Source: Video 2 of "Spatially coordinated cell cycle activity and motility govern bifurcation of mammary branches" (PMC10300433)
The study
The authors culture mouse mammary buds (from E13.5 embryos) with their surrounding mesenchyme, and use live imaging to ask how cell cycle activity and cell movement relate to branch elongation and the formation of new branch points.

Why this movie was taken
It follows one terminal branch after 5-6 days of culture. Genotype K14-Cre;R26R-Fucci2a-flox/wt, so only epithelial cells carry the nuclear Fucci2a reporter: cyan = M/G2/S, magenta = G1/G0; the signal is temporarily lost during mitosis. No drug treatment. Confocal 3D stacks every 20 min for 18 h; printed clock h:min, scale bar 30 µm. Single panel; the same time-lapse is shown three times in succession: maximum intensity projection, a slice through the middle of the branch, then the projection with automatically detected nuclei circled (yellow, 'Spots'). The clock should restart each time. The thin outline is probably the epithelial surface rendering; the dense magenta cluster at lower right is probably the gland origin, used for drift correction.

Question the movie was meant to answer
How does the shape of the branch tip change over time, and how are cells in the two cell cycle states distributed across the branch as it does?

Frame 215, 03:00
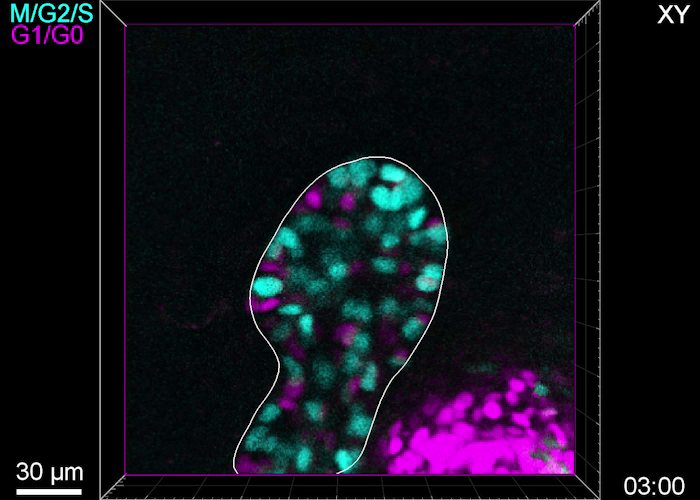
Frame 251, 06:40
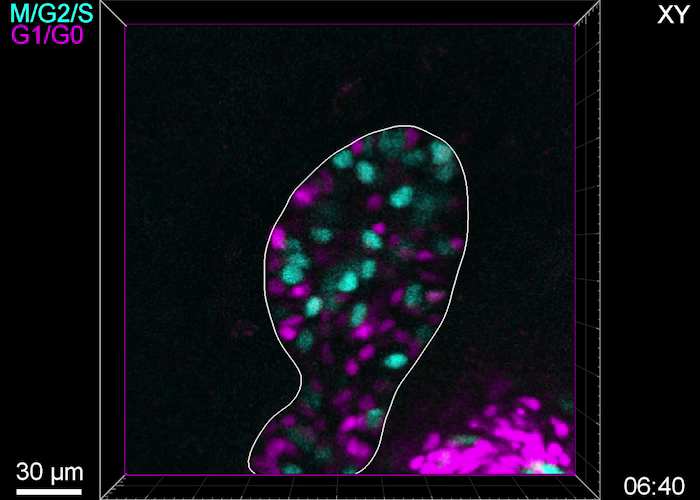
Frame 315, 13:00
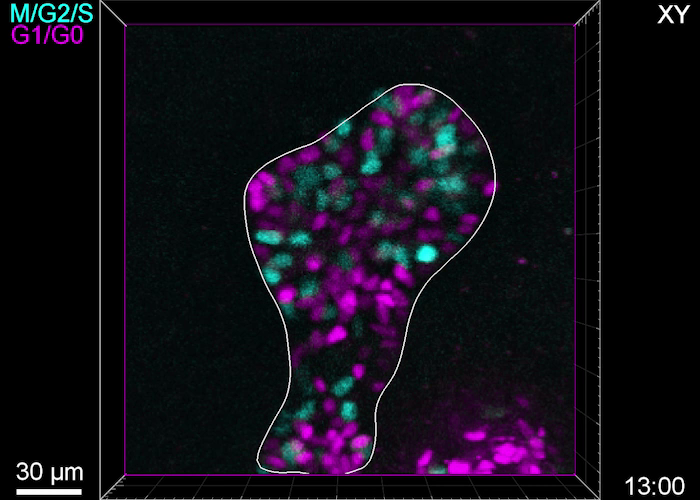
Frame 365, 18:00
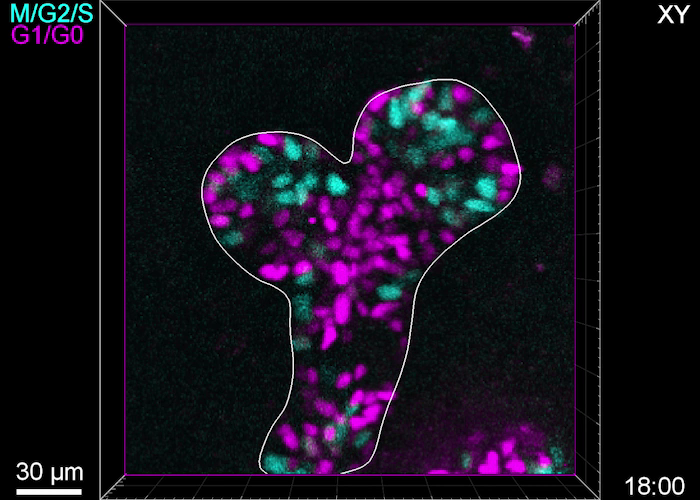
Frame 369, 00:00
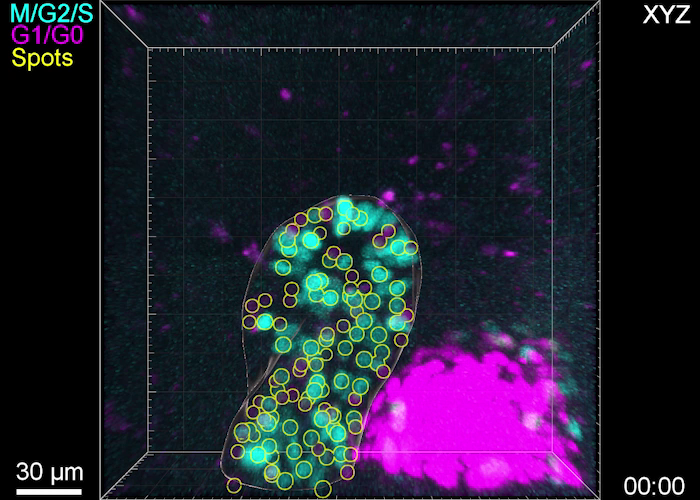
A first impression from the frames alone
Stalk cells leave S/G2/M nearly together and some S/G2/M nuclei return hours later. Seen: most bright S/G2/M nuclei in the stalk and neck are lost between about 04:00 and 06:40, and S/G2/M nuclei are present again in the lower stalk by about 10:40-13:00. A gradual, asynchronous exit would not give such a tight change followed by a return. Inference: neighbouring cells may share cycle phase, so a G1/G0 stalk at one time point need not mean arrest. The final G1/G0 junction could likewise be partly a phase snapshot; its G1/G0 signal brightens over hours, which favours a longer stay.

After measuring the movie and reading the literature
Branch-wide cell cycle exit; stalk return is weak
In this one growing mammary branch most cells leave the DNA-copying and dividing part of the cell cycle over several hours, in tip as well as stalk, and the later return in the stalk is only a few nuclei, of which just one was clearly seen to change phase in place.

Three tests this finding needs are missing: a nucleus followed from exit to re-entry, tracking in depth, and an unimaged control. The available tests went mostly against the first reader.

The exit is real. In the lower-stalk slice, S/G2/M nuclei fall from 15 of 18 at 0 h to 3 of 25 at 8 h, midpoint 5.4 h and 10-90% width 3.5±0.7 h. Through the full depth the fall is nearly linear over seven hours, so the tight 04:00-06:40 window is partly a single-plane impression. The tip falls in parallel, 23 of 26 to 18 of 43. The stalk does go lower, so a local contribution remains possible. Cyan nuclei also dim over these hours, and some may have been missed.

The return is weak: 3 of 25 at 8 h against 6 of 19 at 12 h, p=0.14. Absolute counts in projection change by a few nuclei. Of about six real cyan stalk nuclei at 10:40, one turns from grey to cyan in place between 8:20 and 9:00, as G1-to-S entry should look; two are possible and the rest could not be followed. Double-positive nuclei show no burst. Magenta nuclei appear at the stalk base, and the paper's vectors show stalk cells moving distally before bifurcation (Fig. 6E), so arrival from elsewhere, which the first reader said would refute the idea, is not excluded.

Phase sharing between neighbours is not supported. Within 12 µm, stalk z-scores are 0.2 to 1.4, while the same test finds the known tip-to-branch-point pattern at z=8.7. With about 20 nuclei per frame this negative is limited. Speed alone does not show synchrony either: a simple asynchronous model falls almost as fast for short S/G2/M.

Among other movies, the stalk exit and return repeats in 0 of 2. V6 declines later and branch-wide; V1 does not decline.

The paper already reports that imaging lowers cycle activity in tip and duct and that ducts retain S/G2/M cells. It does not describe this return. Its decline is much gentler than the one here, so I give imaging only about 50% as cause. What I hold at about 75% is descriptive and limited to this branch: a branch-wide fall from a high start, then a small mixed S/G2/M population in the stalk. The caution that one G1/G0 snapshot does not prove arrest is reasonable, but rests here on one clear nucleus.

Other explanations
1. Neighbouring stalk cells share phase: about 7%. The outline-cleaned test gives stalk z = 0.5, 0.2, 1.4, 0.4 at 0-12 µm (90-172 pairs, four time windows) and -2.1, -0.8, -1.3, 1.5 at 12-25 µm. The same test on the whole branch at 15-18 h gives z=8.7. The earlier z=2.6 did not survive cleaning. Power is limited.

2. Loose synchrony of the whole branch: about 35%, compatible with the best explanation. For: 15/18 stalk and 23/26 tip nuclei in S/G2/M at 0 h. Against proof: a simple asynchronous model with daughters held in G1 falls in 4.7 h if S/G2/M lasts 6 h and 6.3 h if 8 h; slice width 3.5 h favours some synchrony, full depth (about 7 h) does not.

3. Arrival from another depth or below the field: contributes, about 50%. For: at most 1-3 of about 6 returned nuclei are explained in place; bright magenta nuclei appear at the stalk base at 11-13 h; Fig. 6E, a branch of similar outline, shows many stalk vectors pointing toward the tip before bifurcation. Against: 1 clear in-place change. This was the first reader's refuting case and is not excluded.

4. Persisting S/G2/M cells: contribute. One nucleus near x 280-300 is cyan in projection through 6-10 h, but in slice it is faint or pale at 9:20, so persistence and fresh entry cannot be separated.

5. Bleaching, depth or display change: about 10% as main cause. Against: slice background stable to about 16 h; stalk cyan brightness recovers. For: mean cyan nuclear brightness falls 171 to 103 (tip, 0 to 10 h) and 131 to 94 (stalk, 0 to 6 h) before recovering, so some dim cyan nuclei may be missed.

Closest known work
Nearest, opened: PMC10300433 (source). Same branch; reports decline with imaging and residual S/G2/M in ducts. Left as new: only that 1 stalk nucleus (possibly 3) of about 6 appears to enter S in place after the exit. PMC8915856 (opened): Fucci mouse embryonic stem cells lose S/G2/M to a nadir about 24 h after feeding and re-enter after medium change; a similar fall and return, but in daily-fed cell culture. PMC10112963 and PMC10620154 (not opened, abstracts only): cell slowing at mammary clefts in organoids; light-prolonged mitosis. They are leads, not tests.

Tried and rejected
Automatic linking (208 tracks of 6 or more points): phase flips mostly fall within one 20 min step and look like identity switches; not used. Automatic backward tracking from 10:40: jumped between neighbours and outline points; only its image strips were used, by eye. Double-positive counts of a check were contaminated by the outline; redone in a check, still no burst. The a check neighbour result z=2.6 fell to 1.4 after cleaning. The earlier claim of a second in-place change near x 365 is withdrawn: the strips in a check do not settle it. The band-to-band shift of cyan nuclei was not recounted after cleaning and is not relied on. V1 elapsed times in a check are approximate. The projection counts had no outline removal, though the outline is fainter there. Detection circles in the third part were not used.

